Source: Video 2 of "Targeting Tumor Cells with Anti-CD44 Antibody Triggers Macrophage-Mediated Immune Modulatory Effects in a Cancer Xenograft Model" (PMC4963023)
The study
The authors treat human breast cancer cells, in mouse xenografts and in culture, with RG7356, an antibody against the constant region of the surface receptor CD44, and test how tumour and host cells respond.

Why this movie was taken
It is the control condition of a live-imaging co-culture assay. Human macrophages, grown from blood monocytes with M-CSF and then IL-10, are labelled with CMTMR Orange (shown yellow). Tumour cells are labelled with CMFDA (green), incubated with human IgG1 isotype control (10 µg/ml in the methods) instead of RG7356, washed, fixed with paraformaldehyde and added onto the macrophages. The tumour line is probably MDA-MB-231; the caption does not say, and HCC-1937 was also used. Single panel, fluorescence, Perkin Elmer Operetta. The methods state one image every 30 min for 10 h, but the file has about 70 frames, so the time per frame is uncertain. No clock or scale bar is visible in the frames supplied.

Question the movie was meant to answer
With control antibody, are the green tumour cells taken up by the yellow macrophages or not, and does their number change over time?

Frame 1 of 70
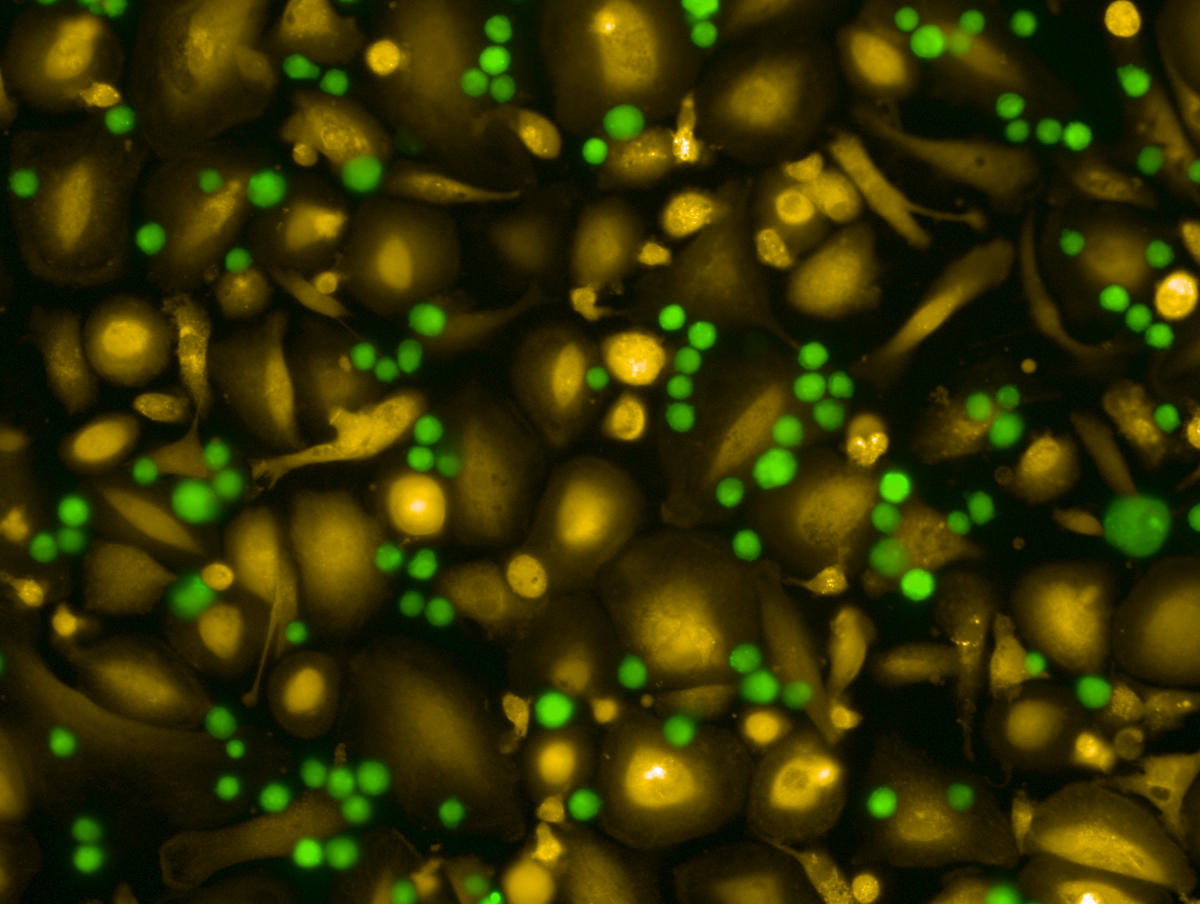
Human macrophages matured in M-CSF and then IL-10 meet fixed breast tumour cells that have no active way to respond. Macrophages sample targets with ruffles and protrusions. When Fcγ receptors bind clustered IgG, actin drives a cup around the target, which is sealed into a phagosome and digested. Here the tumour cells saw only isotype IgG1, which should not bind CD44 and was washed off, so the movie probes background uptake through other routes, such as scavenger receptors. Fixed cells cannot crawl, divide or signal "eat me" by dying, so their directed movement or disappearance would point to the macrophages, though drift or detachment could also shift them.

The macrophages look spread and adherent: many are broad with a thick, bright centre and thin margin, while others are spindle-shaped with long tails, suggesting a polarised, migratory state. A few small, rounded, bright cells may be loosely attached or dying. Roughly a hundred CMFDA-labelled tumour cells lie singly or in short chains and clusters, mostly as smooth, intact spheres. Many overlap macrophages, but this flat projection cannot separate resting on top from being inside. I see no clear phagocytic cup, so this looks like contact before obvious engulfment.

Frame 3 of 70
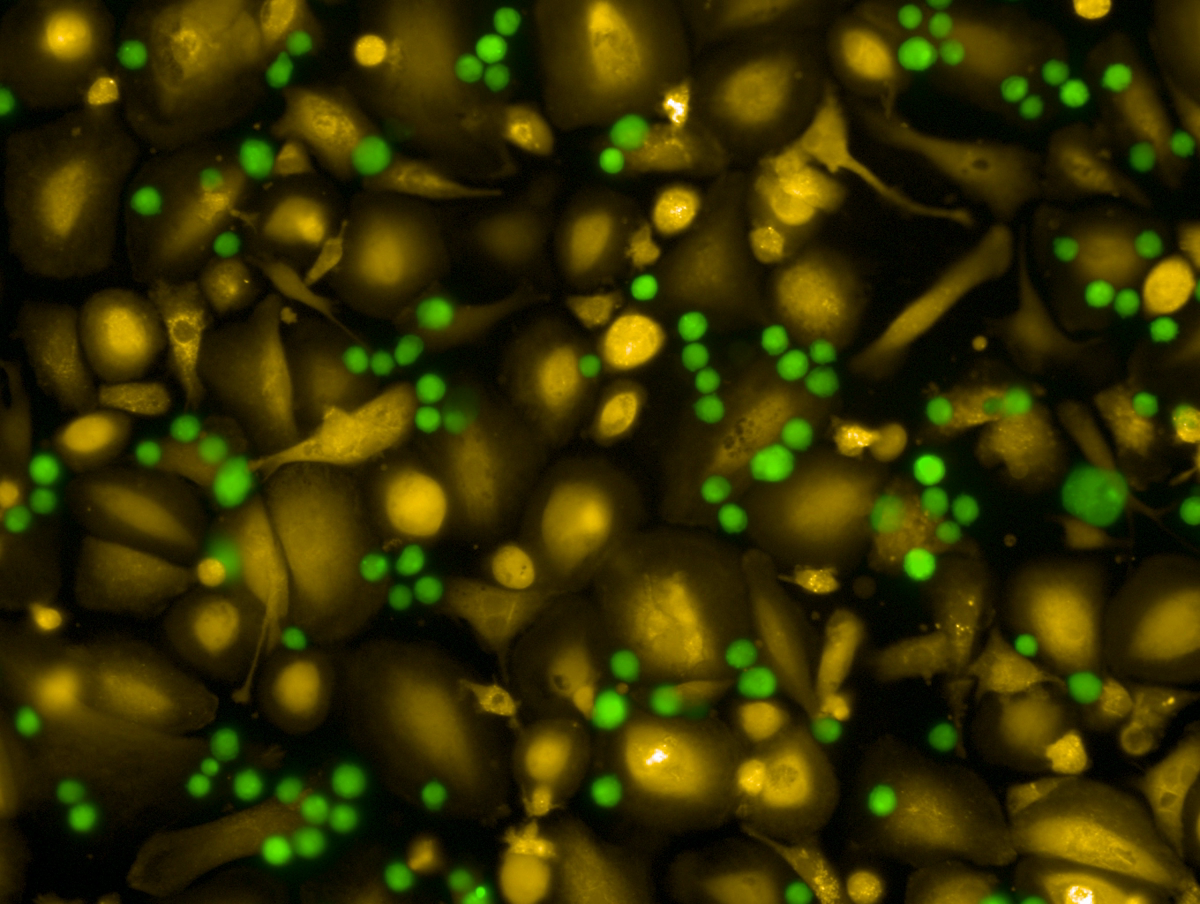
The macrophages are actively reshaping and exploring, but none shows a clear uptake of the fixed tumour cells. A spindle-shaped macrophage at the cell-free gap draws its body toward a neighbouring clump, broadening first into a rounded and then a triangular front, while its thin tail stays anchored at the far end. That fits actomyosin contraction and new protrusion at one end with slow adhesion release at the other. A small bright macrophage spreads from round to irregular, so at least some of these compact cells are probably active rather than dying. A broad macrophage nearby gains small dye-excluding vacuoles, possibly macropinosomes, too small to hold a tumour cell.

The tumour cells remain round, and about as numerous as before. One has left the top of its chain and others have regrouped; pushing or dragging by macrophages could do this, as could passive drift. Over a granular macrophage, one looks dimmer and smaller, a possible early uptake, though partial covering or defocus would look the same.

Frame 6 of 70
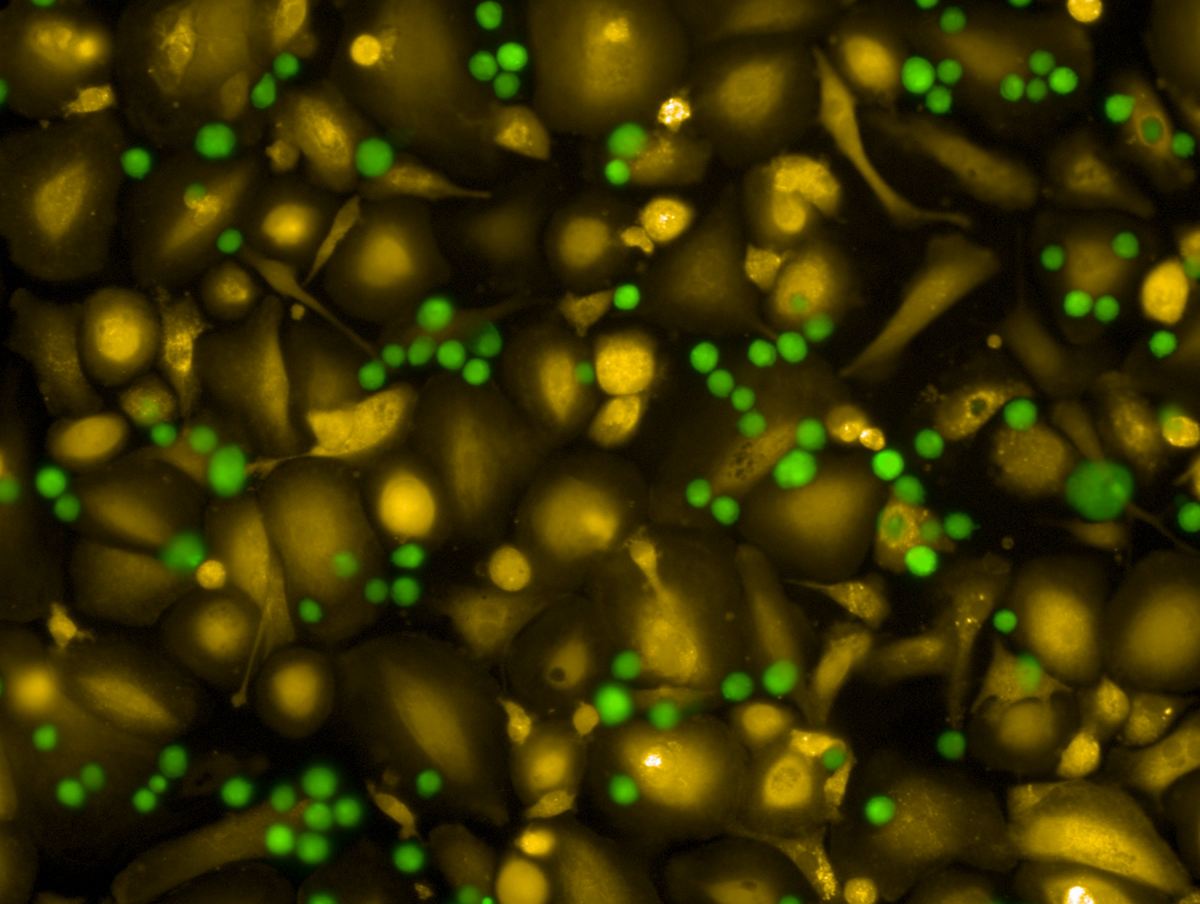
At least four macrophages are now probably engulfing fixed tumour cells, so background uptake occurs even with control antibody. Beside the cell-free gap, a tumour cell at the end of a small group meets a rounded macrophage's edge, slides over its body, and ends up smaller and dimmer within the outline, while its neighbours string out behind it. That ordered, one-way movement fits actin-driven capture better than drift. In the granular macrophage, the dim tumour cell now sits in a sharp pocket rimmed by CMTMR-labelled cytoplasm, as do one in an elongated macrophage nearby and one in a macrophage close to the field edge, whose target passed from its margin into a rimmed pocket within a frame. A cell resting on top would not displace cytoplasm this way. Phagosome acidification could contribute to the dimming, since fluorescein-type dyes like CMFDA fade at low pH, but covering cytoplasm could too.

Scavenger receptors, residual IgG or MerTK, which M-CSF plus IL-10 raises in human macrophages (PMC4429687), might mediate this. Most tumour cells remain outside, with no clear fall in number. The spindle-shaped macrophage has pulled away from the clump and elongated, so that contact was transient.

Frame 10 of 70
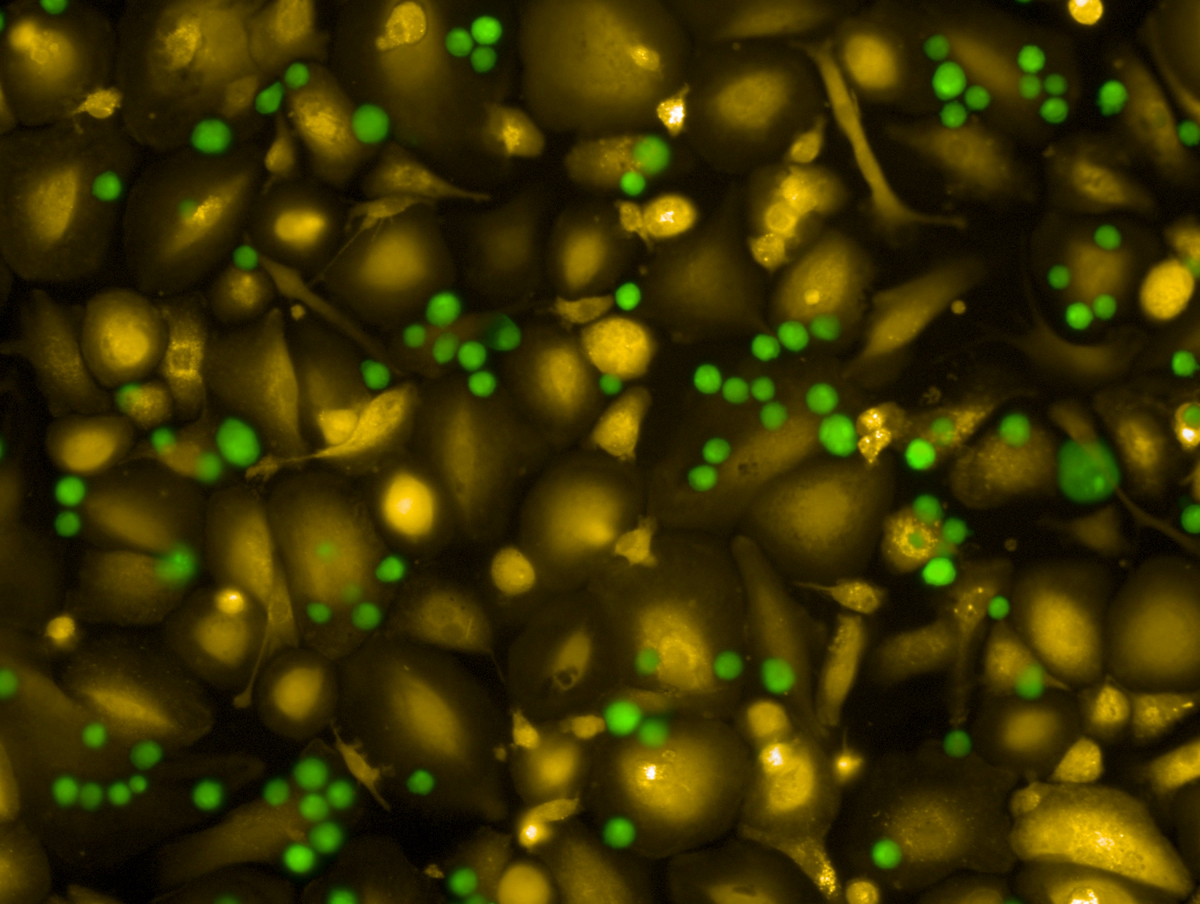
Tumour cells inside three macrophages now lose their label abruptly, so background uptake proceeds to phagosome maturation. In the rounded macrophage beside the cell-free gap, the captured cell shrinks to a small dim disc, its CMFDA signal vanishes by frame 9, and CMTMR then concentrates in a small bright spot at the same place. The macrophage near the field edge repeats this: between frames 9 and 10 its pocket's CMFDA falls from 76 to 10 units while CMTMR, until then excluded, rises to match the cytoplasm around it. The elongated macrophage also loses its pocketed cell by frame 7. Tumour cells outside stay bright, which argues against bleaching, and none reappears beside these macrophages, which argues against release. Acidification, which quenches fluorescein, is the likely cause. CMTMR entering at that moment might reflect fusion with dye-bearing lysosomes, a guess, or simply collapse of the corpse.

A second tumour cell slides over the elongated macrophage and looks dim there without a CMTMR rim, so only contact is shown. The granular macrophage still holds its dim cell in a pocket. Most tumour cells remain bright and outside, so uptake is limited to a few macrophages.

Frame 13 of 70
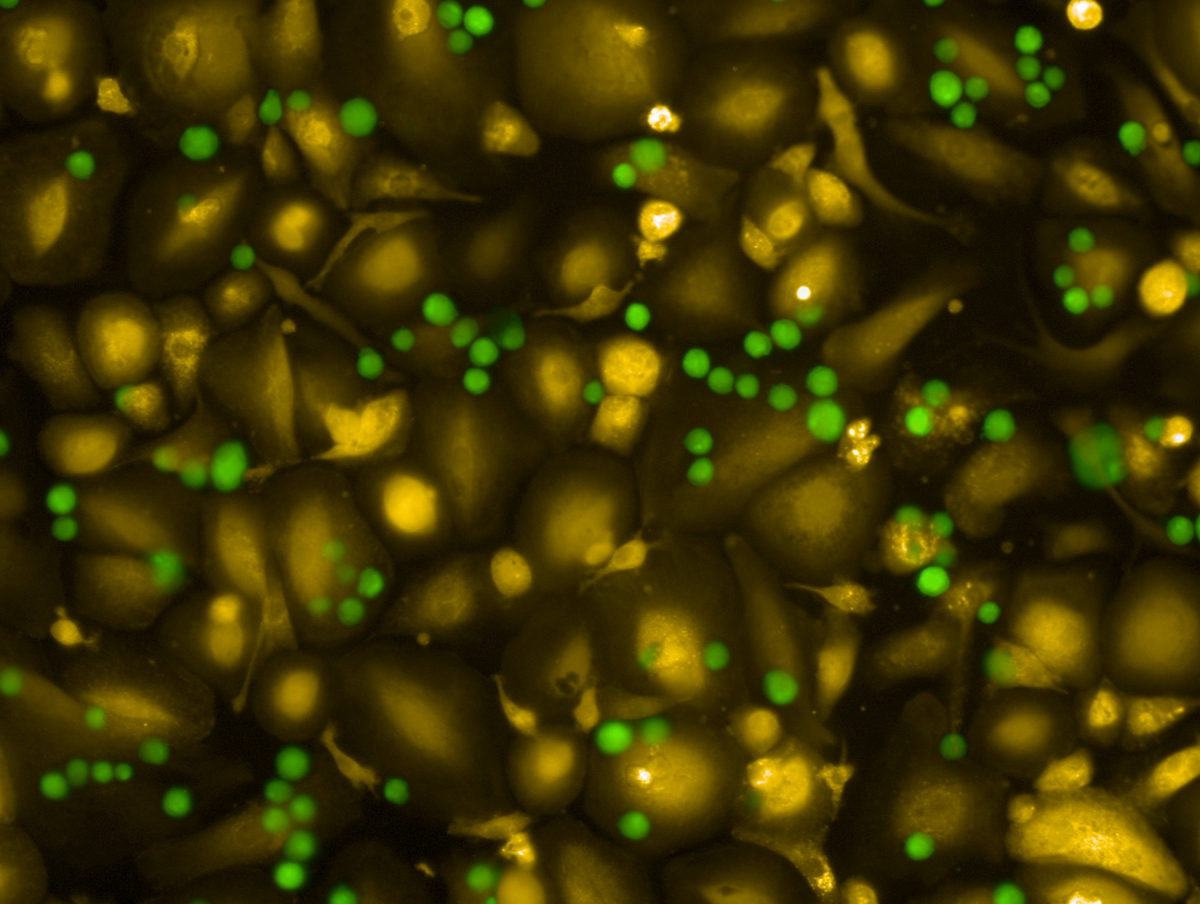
Macrophages that have lost their target's CMFDA are compacting what remains, while at least one more is taking a meal. In the rounded macrophage beside the cell-free gap, the small CMTMR spot sharpens and becomes intense, and in the macrophage near the field edge the emptied pocket contracts to a CMTMR-bright disc, twice as bright as the cytoplasm around it. Dye concentrating as a phagosome shrinks, perhaps a phagolysosome, fits both, although what carries the dye is unknown. In a large macrophage with a speckled centre, a tumour cell at the margin becomes dimmer and smaller and dents the cytoplasm beside the nucleus, a probable capture in progress.

The end member of the chain next to the rounded macrophage dims to a crescent as it overlaps that macrophage's margin, but no CMTMR rim forms round it and its partners stay in line, so covering is the safer reading. The tumour cell over the elongated macrophage brightens again near its edge, so that contact was reversible. The granular macrophage still keeps its dim cell in a pocket. Nearby clumped macrophages spread apart, confirming motility. Most tumour cells remain bright and outside.

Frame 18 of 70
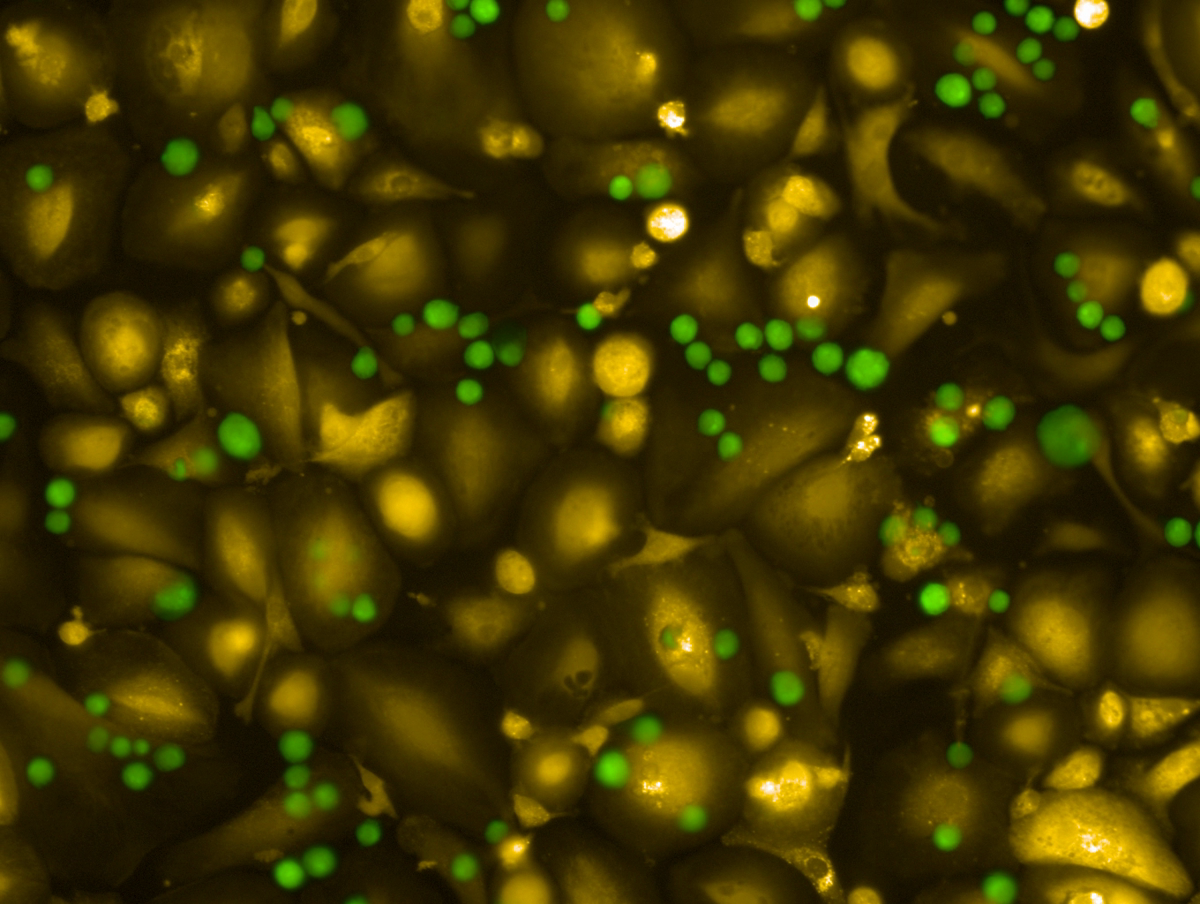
Background uptake continues in scattered macrophages, while most fixed tumour cells stay bright and outside. The clearest case is the large macrophage with the speckled centre: its tumour cell now lies in a pocket rimmed by CMTMR-bright granules and shrinks to a patchy crescent, consistent with phagocytosis and the start of digestion. The elongated macrophage that lost its pocketed cell earlier now carries an intense CMTMR spot, and the spots in the rounded macrophage and in the one near the field edge persist, so a compact residue seems a common end point.

Dimming alone does not show uptake. In a broad, domed macrophage carrying several tumour cells, those over its thick centre fade to faint blurs while two near its thin margin stay bright. None gains a rim or disappears, so being out of focus above or beneath the dome explains this better than acidification. The crescent at the rounded macrophage's edge likewise reappears as a dim disc beside it. In the lower of two compact, stacked macrophages, a tumour cell slips under the body until only a trace shows, which could be hiding rather than capture.

Neighbouring spindle-shaped macrophages broaden into fans, showing continued protrusion. Tumour cells shifting in at the field edge make a simple count unreliable.

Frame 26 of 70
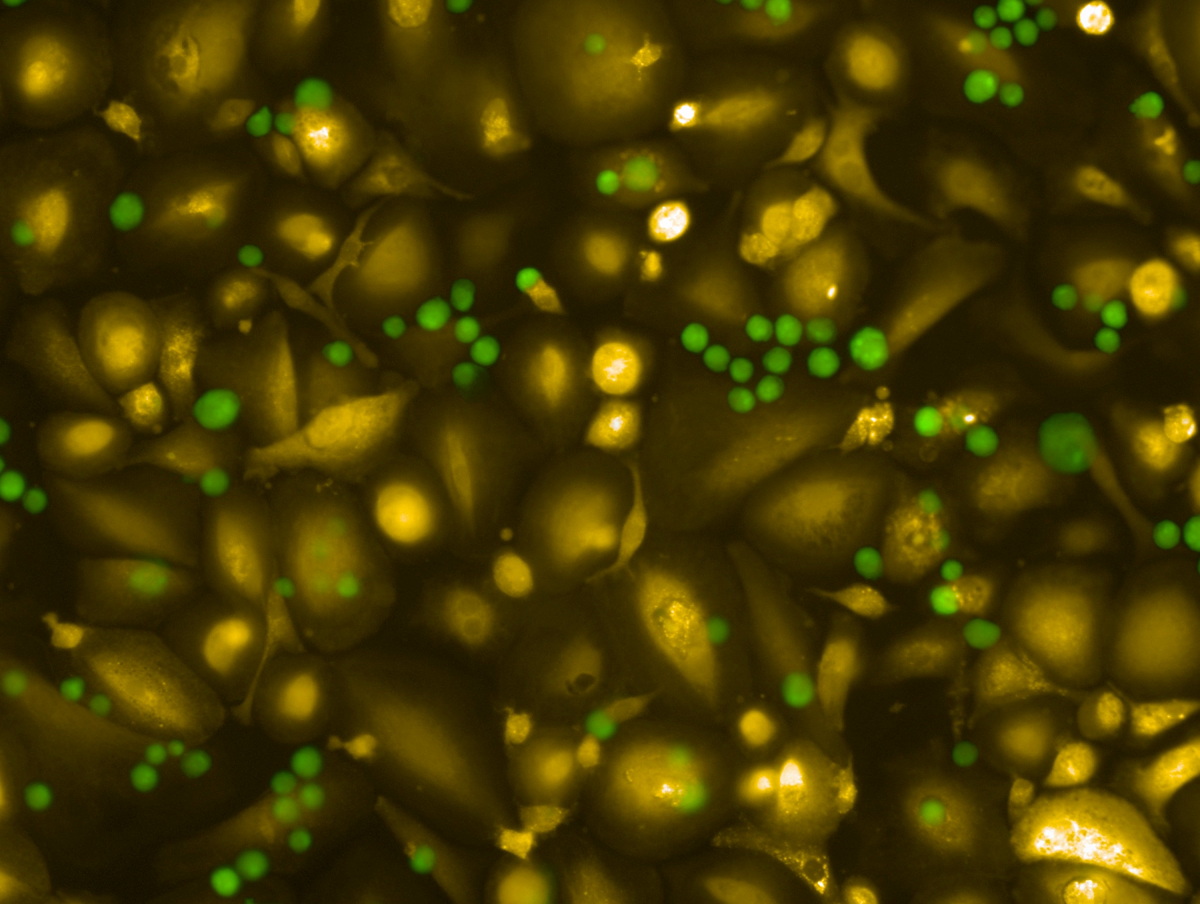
Macrophages complete several meals in this interval, at different speeds, while others merely carry or displace tumour cells. A broad macrophage among a tumour-cell group draws one into a CMTMR-rimmed pocket by frames 20-22; the CMFDA is gone a frame later and a CMTMR-bright disc takes its place, the same sequence as in the rounded macrophage. The large speckled macrophage is slower: its tumour cell dwindles to a crescent and fades by about frame 24. In the granular macrophage, which spreads at the same time, the dim cell and its pocket vanish, leaving two compact CMTMR-dense bodies. Acidification with proteolysis is the likely cause in each.

In the domed macrophage with a very bright centre, tumour cells shift over the body and become dim and blurred, which focus or covering could explain. The lower stacked macrophage also hides its tumour cell again after a brief reappearance at the edge, so that case stays open.

Contact alone is not engulfment: a small macrophage migrates away with a bright tumour cell at its front, probably adhesively attached. A tumour-cell pair rotates and joins the chain by the rounded macrophage, pushed by membrane movement or drift. Most tumour cells remain bright and outside.

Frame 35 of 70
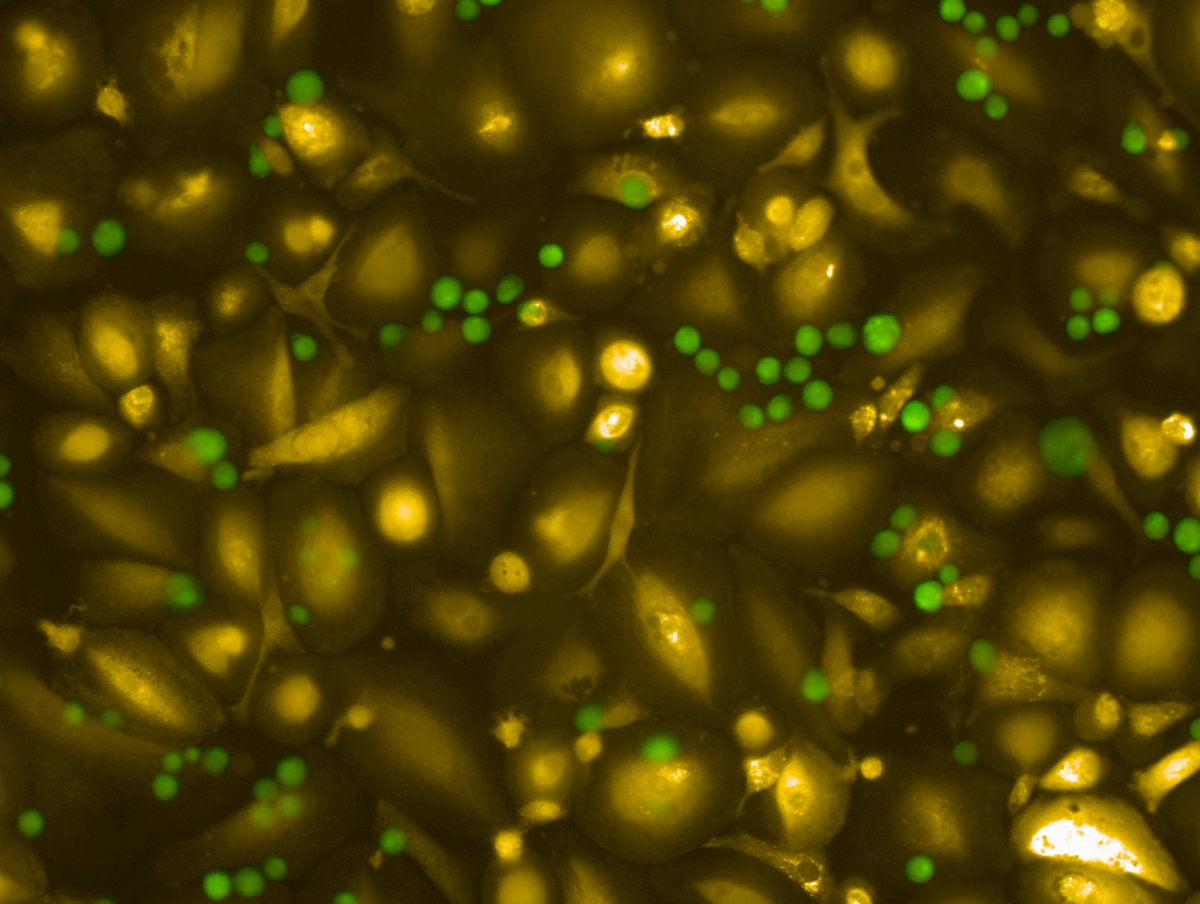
Three macrophages take tumour cells inside in this interval, but much of the contact is reversible. The small macrophage that carried a tumour cell at its front now surrounds it: the CMFDA sphere moves into the body, gains a CMTMR-labelled rim and shrinks in outline, so adhesion has probably become engulfment. Above the stacked pair, a macrophage with two tumour cells encloses one in a sharp rim by frame 31, among small vacuoles, while the other slips off still bright. The granular macrophage starts a second meal: a small, dim tumour cell passes from its margin into the body and by frame 35 lies in a forming pocket. One phagocyte can therefore feed repeatedly.

In the broad macrophage that emptied its pocket earlier, the CMTMR-bright disc breaks into a string of granules, as expected if the residual phagosome fragments, though budding itself is not resolved. In the lower stacked macrophage, a faint tumour-cell crescent re-emerges and shifts along its margin, so that cell was hidden, not digested. Elsewhere, a tumour cell slides off a broad macrophage's centre.

Two rounded, intensely labelled macrophages spread into irregular, ruffled shapes, so they were viable. The central chain keeps all eleven bright tumour cells, showing little clearance there.

